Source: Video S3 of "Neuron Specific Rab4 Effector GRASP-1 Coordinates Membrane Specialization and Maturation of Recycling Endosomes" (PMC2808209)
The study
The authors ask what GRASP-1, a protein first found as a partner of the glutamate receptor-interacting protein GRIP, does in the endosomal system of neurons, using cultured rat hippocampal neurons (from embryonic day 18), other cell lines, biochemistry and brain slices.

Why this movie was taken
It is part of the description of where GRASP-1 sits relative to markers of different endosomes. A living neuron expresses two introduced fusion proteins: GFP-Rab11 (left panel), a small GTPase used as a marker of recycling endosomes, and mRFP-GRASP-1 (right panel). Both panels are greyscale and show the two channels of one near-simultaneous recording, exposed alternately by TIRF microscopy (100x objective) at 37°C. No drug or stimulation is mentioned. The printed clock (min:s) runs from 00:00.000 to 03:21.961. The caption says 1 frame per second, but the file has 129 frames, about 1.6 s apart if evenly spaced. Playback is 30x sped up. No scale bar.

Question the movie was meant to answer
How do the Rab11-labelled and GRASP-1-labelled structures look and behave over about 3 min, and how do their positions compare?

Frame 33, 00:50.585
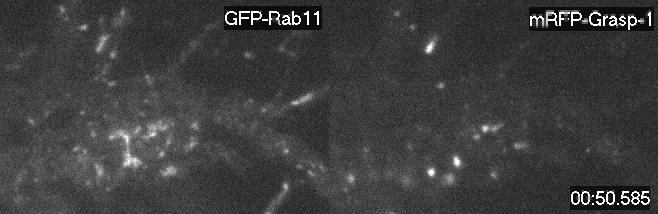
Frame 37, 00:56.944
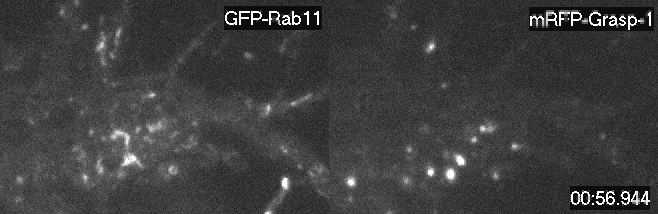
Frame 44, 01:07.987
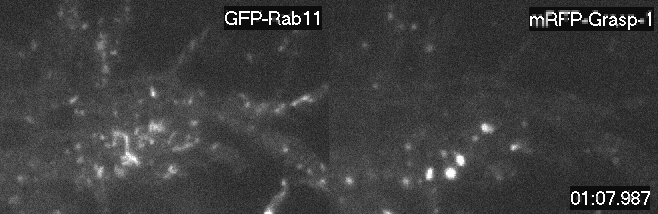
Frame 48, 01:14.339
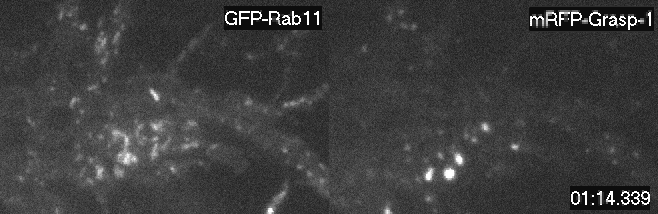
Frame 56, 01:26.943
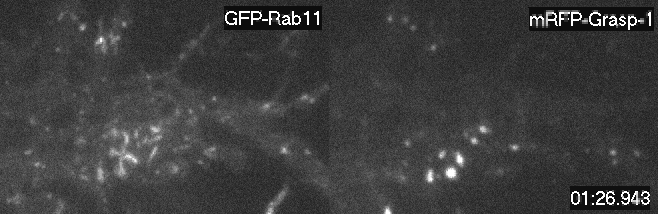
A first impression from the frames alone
A GRASP-1 spot becomes bright first, and Rab11 tubules then reach it twice. Seen: GRASP-1 sharpens and brightens beside the node between about 0:51 and 0:57. A Rab11 leg then points to that spot by about 0:58 to 1:03, withdraws, and a second strand reaches it by 1:21 to 1:27. Inference: GRASP-1 may concentrate first and act as a capture or tethering point for Rab11 tubules, rather than arriving with them. This would fit a handover from an earlier endosome to the recycling endosome. One site cannot establish direction of cause, and the GRASP-1 body may simply have risen into the TIRF layer beside an already active tubule.

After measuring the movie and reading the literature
GRASP-1 spot brightens; Rab11 strands then touch it
In one living neuron, two Rab11-labelled strands in turn touch a GRASP-1 spot that has just sharpened into view, but across 51 GRASP-1 spot appearances in the same movie Rab11 does not come later than GRASP-1, so this one site gives no general order.

The sequence the first reader described is largely visible, at one site in one cell. A GRASP-1 spot below a branched Rab11 node brightens from 0:49 to 0:55. A Rab11 foot starts towards it at frame 35 and bridges it in frames 38-42; the bridge is broken in frames 43-49, and a second strand arrives by another path in frames 52-57. A weak Rab11-channel signal already fills the spot at frames 36-37, before the bridge, and persists between contacts. Part of it may be bleed-through, for which no single-label control exists.

The tests the capture idea needs mostly cannot be run: depth, GRASP-1 depletion and a second Rab11 cell are not available. The one that could be run came out against it. Over 51 GRASP-1 onsets in this movie Rab11 comes no later (half-rise 0.46 frame earlier, CI -0.98 to -0.12). Cross-correlation peaks at zero and recovers artificial three-frame delays. Of 46 clear cases, 7 have Rab11 later by three frames or more and 8 earlier. Bleed-through and 1.6 s sampling could hide a small delay. From the node, strands point at this spot no more often than in several other leftward directions, though that is one node.

My own preferred reading, an endosome rising into the TIRF layer beside an active network, is also an inference. In its favour, the spot narrows from 6.3 to 3.5 pixels and shifts 6 pixels as it brightens, and both channels later fade and return together. Against it, onset sharpening is not general (14 wider, 8 narrower, 29 neither of 51), the haze stands out from its surroundings only from about frame 30, and the expected 'red leaves last' is not shown. I put it at about 60%. Fresh recruitment of GRASP-1 with chance contact remains a fair rival.

The source already covers the event. Video S4 is the authors' crop of this site. The text says motile Rab11 tubules only transiently overlap with GRASP-1 endosomes, and the model has GRASP-1 coupling Rab4 and Rab11 membranes through syntaxin 13. Figures 9, S5 and S6 show the overlap (Fig 9B live over 11 s, the rest fixed) and no order of arrival. Kiss-and-run of Rab11 vesicles on sorting endosomes is described for FERARI.

What is left is a timing measurement with an ordinary answer: in this cell GRASP-1 and Rab11 signals appear together within about one frame on average, and the focal order is a single case.

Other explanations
1. GRASP-1 concentrates first and captures Rab11 strands: about 12%. For: order at this 1 site (best lag +1 frame), and two contacts with the same spot. Against: of 46 onsets with clear correlation, median lag 0; 7 have Rab11 later by 3 frames or more and 8 earlier. Direction test from the node, f28-61: strands reach 14 px towards the spot (about 130 degrees) in 9-15% of frames, no more than in other leftward directions (12-29% over 150-225 degrees) and less than along the standing hook (38-71%); 0 of 34 frames to the right. One node, and one of those other directions also passes near a GRASP-1 spot, so this is weak evidence.

2. New recruitment of GRASP-1 onto membrane at the site, with contacts by chance: about 20%. For: rise in 3-4 frames, and no general sharpening at onset. Against: blurred, shifted precursor at f30-33.

3. Lateral arrival of the body from a few pixels below, without depth change: about 8%. For: 6 px shift. Against: sharp narrowing and about fourfold amplitude gain at once.

4. Bleed-through accounts for the early Rab11-channel signal in the spot: part of it is plausible. Gain ratio at the focal onset is 0.19; several strong onsets have only 0.11-0.12 or below zero (red clipped, so ratios are upper limits). It cannot make the separately shaped strands. It would also pull the population lag and the overlap towards zero lag, so these cannot exclude a small, slow Rab11 delay.

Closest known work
PMC2808209 (source; opened, passages): same event shown in Video S4, same transient overlap stated, same coupling model. What is left: only the timing measurement, whose answer is no GRASP-1 lead in this cell.

PMC9359993 (opened, passages): FERARI tether supports kiss-and-run of Rab11 vesicles on SNX1 sorting endosomes in the C. elegans intestine. Same: brief Rab11 contacts with a sorting endosome. Differs: other tether and organism, with genetic tests.

PMC5824891 and PMC6453939 (listings only, not opened): Vps3/Vps8 between Rab4 and Rab11 carriers; syntaxin 13 vesicles tethered by Vps13B. Neither listing mentions GRASP-1.

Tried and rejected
General sharpening at onset: not found (14 wider, 8 narrower, 29 neither of 51; at disappearance 17 wider, 9 narrower, 22 neither of 48). My earlier statement that the body was already there throughout is withdrawn: the haze is distinct only from about f30. Deeper-red-field prediction: not shown. Dim and bright onsets apart: lags -0.38 and -0.80 frame, intervals include 0. Straight-line bridge measure missed the second strand; replaced by a maximum over 3 px plus picture strips. Fits before f32 in a check jumped between spots and were dropped. Rab11 at GRASP-1 spots 0.74, matched GRASP-1-free 0.23, same sites 64 frames away 0.42: confirms overlap, not direction. A bright GRASP-1 spot near y95, x72 gains Rab11-channel signal with no obvious tubule. No splice or frame jump.

